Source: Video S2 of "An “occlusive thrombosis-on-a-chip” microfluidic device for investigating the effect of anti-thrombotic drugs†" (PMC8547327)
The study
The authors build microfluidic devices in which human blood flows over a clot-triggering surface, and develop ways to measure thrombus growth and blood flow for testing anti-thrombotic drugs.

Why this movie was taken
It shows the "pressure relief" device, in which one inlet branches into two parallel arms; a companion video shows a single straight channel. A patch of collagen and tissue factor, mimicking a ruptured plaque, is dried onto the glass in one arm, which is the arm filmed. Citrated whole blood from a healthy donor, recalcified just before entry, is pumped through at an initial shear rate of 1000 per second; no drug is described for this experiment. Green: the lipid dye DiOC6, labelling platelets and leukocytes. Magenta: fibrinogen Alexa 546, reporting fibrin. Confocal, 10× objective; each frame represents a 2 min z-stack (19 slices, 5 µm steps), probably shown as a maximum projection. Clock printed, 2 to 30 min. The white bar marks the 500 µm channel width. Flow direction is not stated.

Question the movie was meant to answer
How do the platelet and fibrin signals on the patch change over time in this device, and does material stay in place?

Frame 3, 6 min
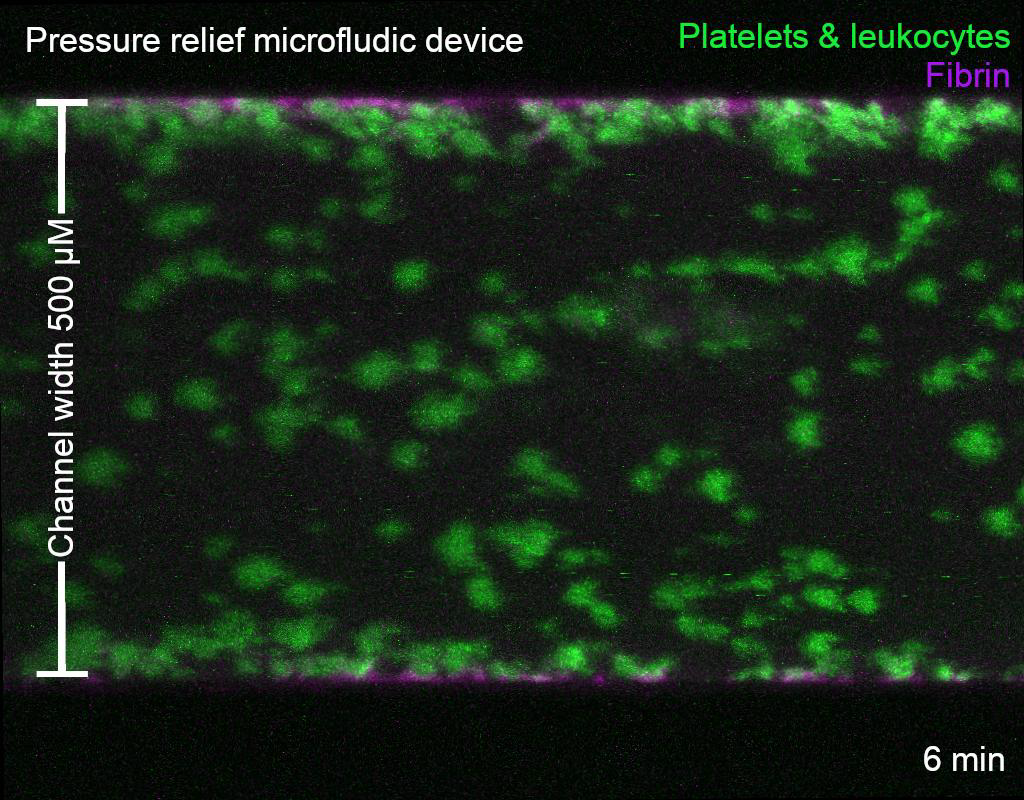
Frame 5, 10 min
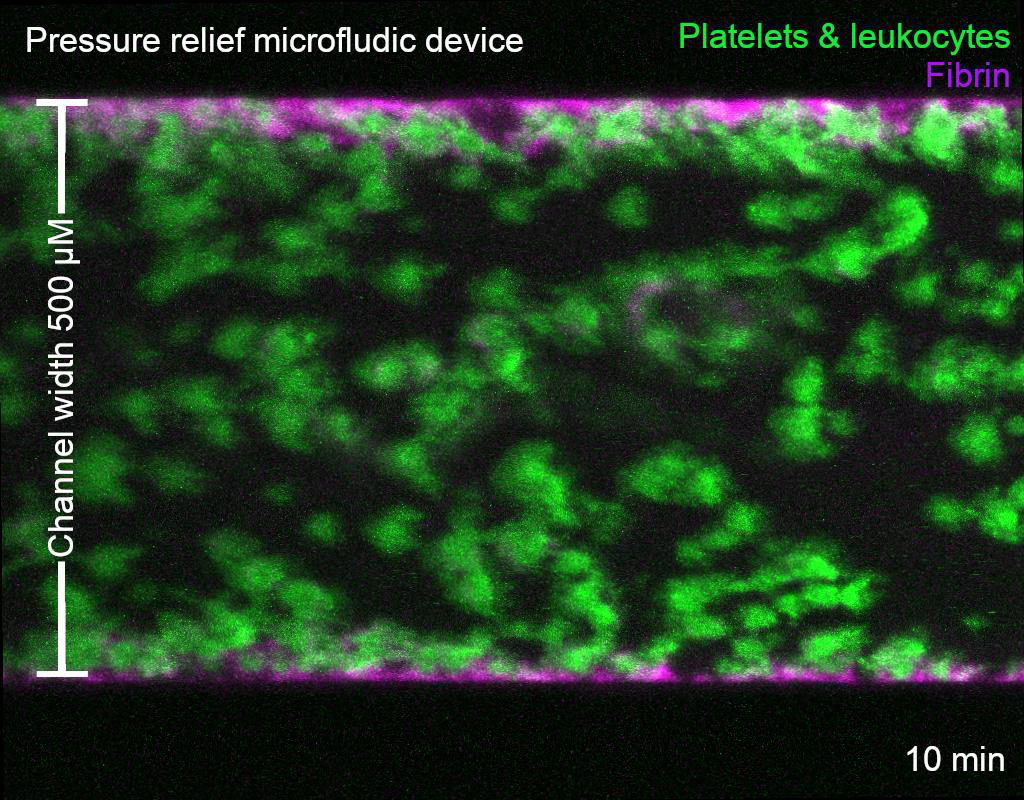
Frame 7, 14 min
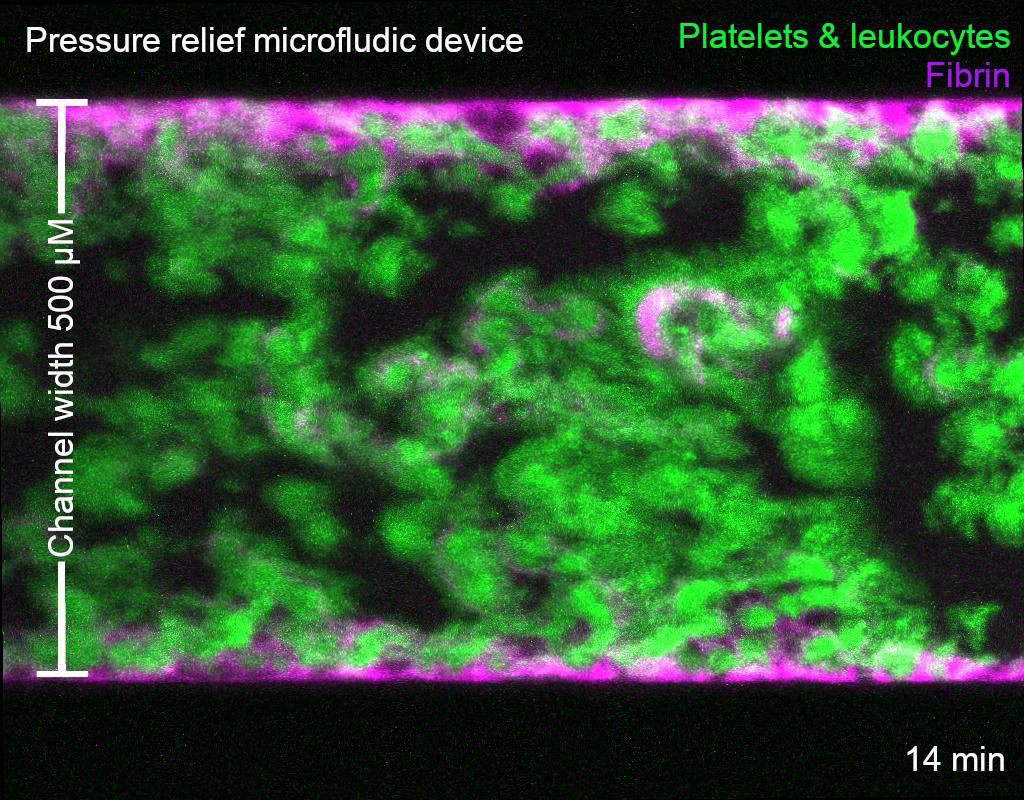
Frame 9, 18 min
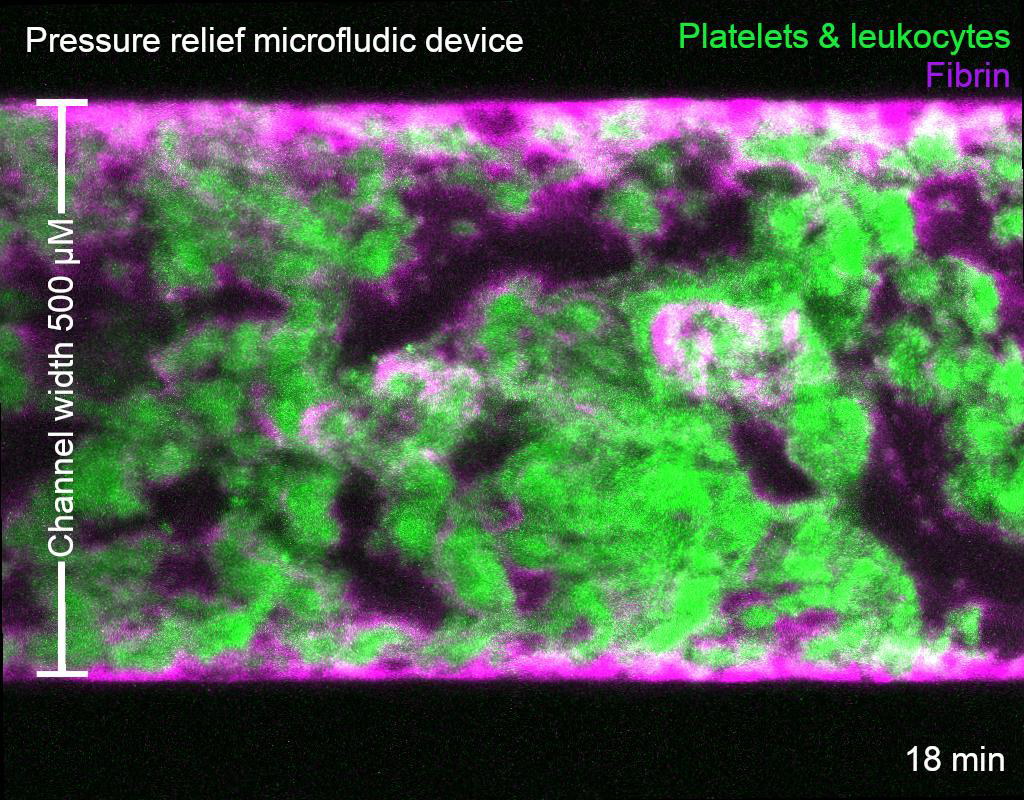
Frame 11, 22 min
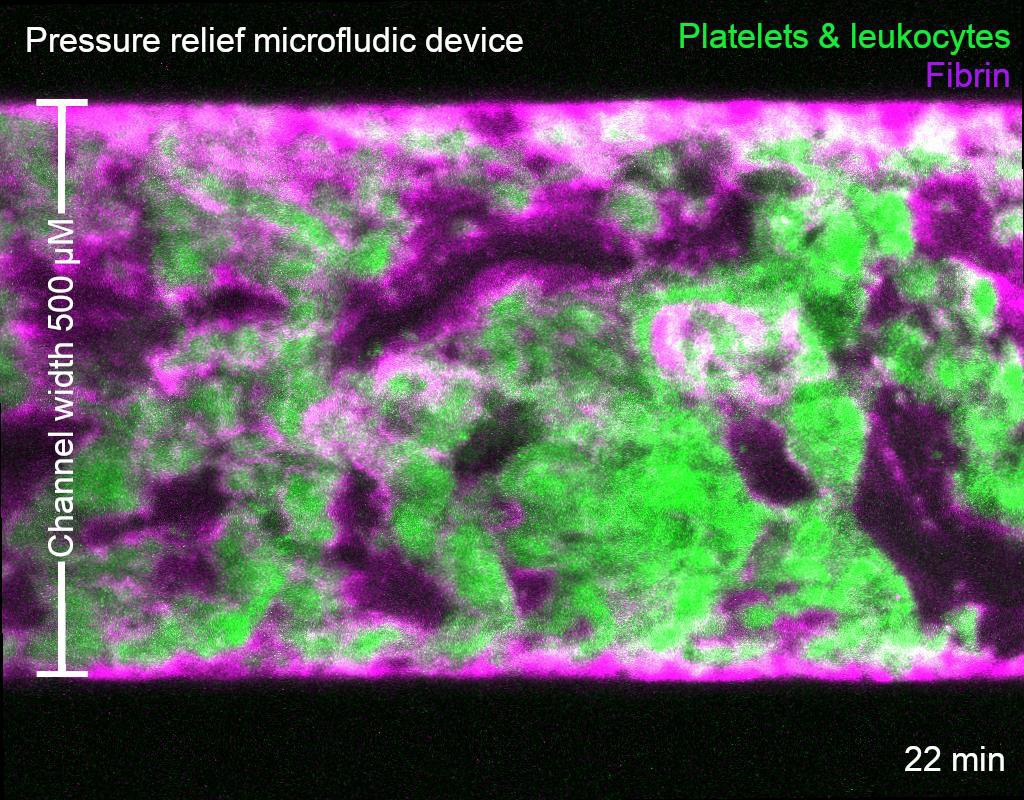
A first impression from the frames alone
Abrupt, streaky DiOC6 infill that consolidates within about 2 min instead of washing away. Seen: aggregates enlarge steadily to 12 min. By 14 min dimmer, streaky DiOC6 signal occupies most spaces over roughly 300 µm, and by 16 min it is brighter and sharper-edged. Passing-cell dashes, sparse at 10–12 min, are gone by 14 min. Inference: this looks more like a switch than continued single-platelet capture. As this arm's resistance rises, blood diverts, and slowed flow keeps ADP, thromboxane, thrombin and cells in place, which narrows the arm further. In this view the relief branch protects the clot but also helps close the injured arm. Alternatives are upstream aggregates lodging here, or the infill itself causing the stop. Leukocytes or settling cells could contribute, as DiOC6 does not separate them from platelets.

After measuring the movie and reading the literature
Late platelet-stain infill in a clotting channel
In 1 of 1 relief-arm movie, platelet-stain material quickly fills a gap between older clumps shortly before arrest is visible, and similar filling in 1 of 1 movie without a relief arm shows that such an arm is not required, but the paper's still images of other relief-arm runs do not show such a step, so it is not a general way of closing.

Limits come first. This run has no flow trace, no faster imaging, no cell-type label and no second relief-arm movie, so the cause of the infill is untested. What can be asked is whether it is real, and whether it needs a relief arm.

It is real but local. In 1 of 1 relief-arm movie, between the 12 and 14 min stacks, one connected region of about 11,000 square micrometres became bright, almost ten times larger than the largest new patch in the preceding interval. The peak at 14 min holds at 4 of 4 threshold pairs, and the material stays to 30 min. Yet the space already held dim haze at 12 min, whole-field signal grew smoothly, and about a fifth of the channel never filled. 'Abrupt switch' overstates it.

The companion movie tests the need for a relief arm. In 1 of 1 single-channel movie, a similar, larger infill appears at 22-24 min and is gone by 28 min. During its first stage no significant change in moving-cell dashes was found. A relief arm is therefore not required. Slowing is not excluded there, since the paper's mean single-channel flow dips at that time, and too few dashes remain at 24 min to judge.

In the relief movie, fixed spots and a fixed fibrin pattern appear from 16 min, after the main infill. If the infill is packed platelets, trapped blood could not supply it, but about 1% of the initial flow could (inference). Against my reading, dashes had already fallen sharply by 8 min, so slow flow may have come first and helped. I favour flow-fed bridging of neighbouring aggregates (55%) over the first reader's feedback as main cause (22%).

The paper's stills narrow the claim further. In 0 of 4 other relief-type series with aggregates is such a step visible after 12 min, and wide gaps remain although all those groups occluded. Frames are 6 min apart, so brief events could be missed, but visible infill is not shown to be how these devices close. With eptifibatide, unquenched devices close almost without aggregates.

The paper calls growth steady and proposes the diversion feedback for coagulation. Rapid accumulation before occlusion is established; tightening after arrest is known too. What remains is one modest, local case. A flow trace with labelled platelets and leukocytes, imaged every few seconds, would settle order and identity.

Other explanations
A. First reader's feedback: diversion slows the arm, agonists and cells are retained, infill closes it (about 22% as main cause). For: dashes fall from 8 min; group-mean arm flow falls from about 8 min to zero near 16 min; haze precedes the step. Against: a similar step without a relief arm; trapped cells too few under full stasis. Agonists were not measured. The needed test, flow and infill timed in one run, cannot be done here.

B. Preformed upstream aggregates lodging (about 13%). For: abrupt patch; upstream patch out of view; single-channel infill starts in the upstream half. Against: relief-arm upstream bins gain little (0.026, 0.041, 0.018 against 0.221, 0.147); the patch does not touch the upstream ROI edge. Block matching was coarse and mainly followed old aggregates.

C. Leukocytes, settling or loosely held cells (about 7%). For: the paper reports erythrocyte and leukocyte permeation; low 14-16 min texture correlation, 0.21 against about 0.45 later. Against: brightness nears old aggregates (172 against about 185) and lasts to 30 min.

D. Focus, projection or threshold artefact (about 3%). Against: 4 of 4 threshold pairs, no shift. Thresholding does exaggerate abruptness because of the haze.

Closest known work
Nearest: PMC6863762 (review, passages opened): lag, rapid platelet accumulation, occlusion or embolisation, with positive feedback and uneven growth. Same: accelerating, flow-fed accumulation. Differs: high-shear stenosis, no gap-resolved step. What is left as new: one local gap-filling event timed to a 2-min stack in an unstenosed relief arm, with a similar one in a single channel.

PMC8547327 (source, opened): same movie; feedback proposed for coagulation; infill not described.

PMC7596481 (passages opened): rapid accumulation above 3,000 per s, shrinkage after arrest; cites Muthard and Diamond 2012 for arrest-triggered contraction.

PMC9192180 (passages opened): aggregates on collagen contract after imposed flow stop; relevant to late edge sharpening only.

PMC3880267 (passages opened): occlusion and detachment at 500-10,000 per s; no gap infill in the passages read.

PMC10275038 and PMC8745329: seen in search only, not opened.

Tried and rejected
- Claim that infill closes relief arms in general: rejected; 0 of 4 other still series show it, yet those groups occluded.
- Claim of an abrupt start from empty space: weakened by haze at 12 min. The single-channel patches did start darker (median 30).
- Whole-field intensity as a test of a switch: smooth to 14 min.
- Rigid embolus by block matching: none found, but the method is coarse.
- Dash counts as speed: rejected. The detector does find dashes in the single channel, including at 28 min. Only 5 dashes remain at 24 min there, too few to prove flow during the second, larger infill.
- Sharpening as part of infill: not supported; mostly 16-20 min, one edge.
- Green texture in voids to time arrest: too weak; the fibrin channel was clearer.

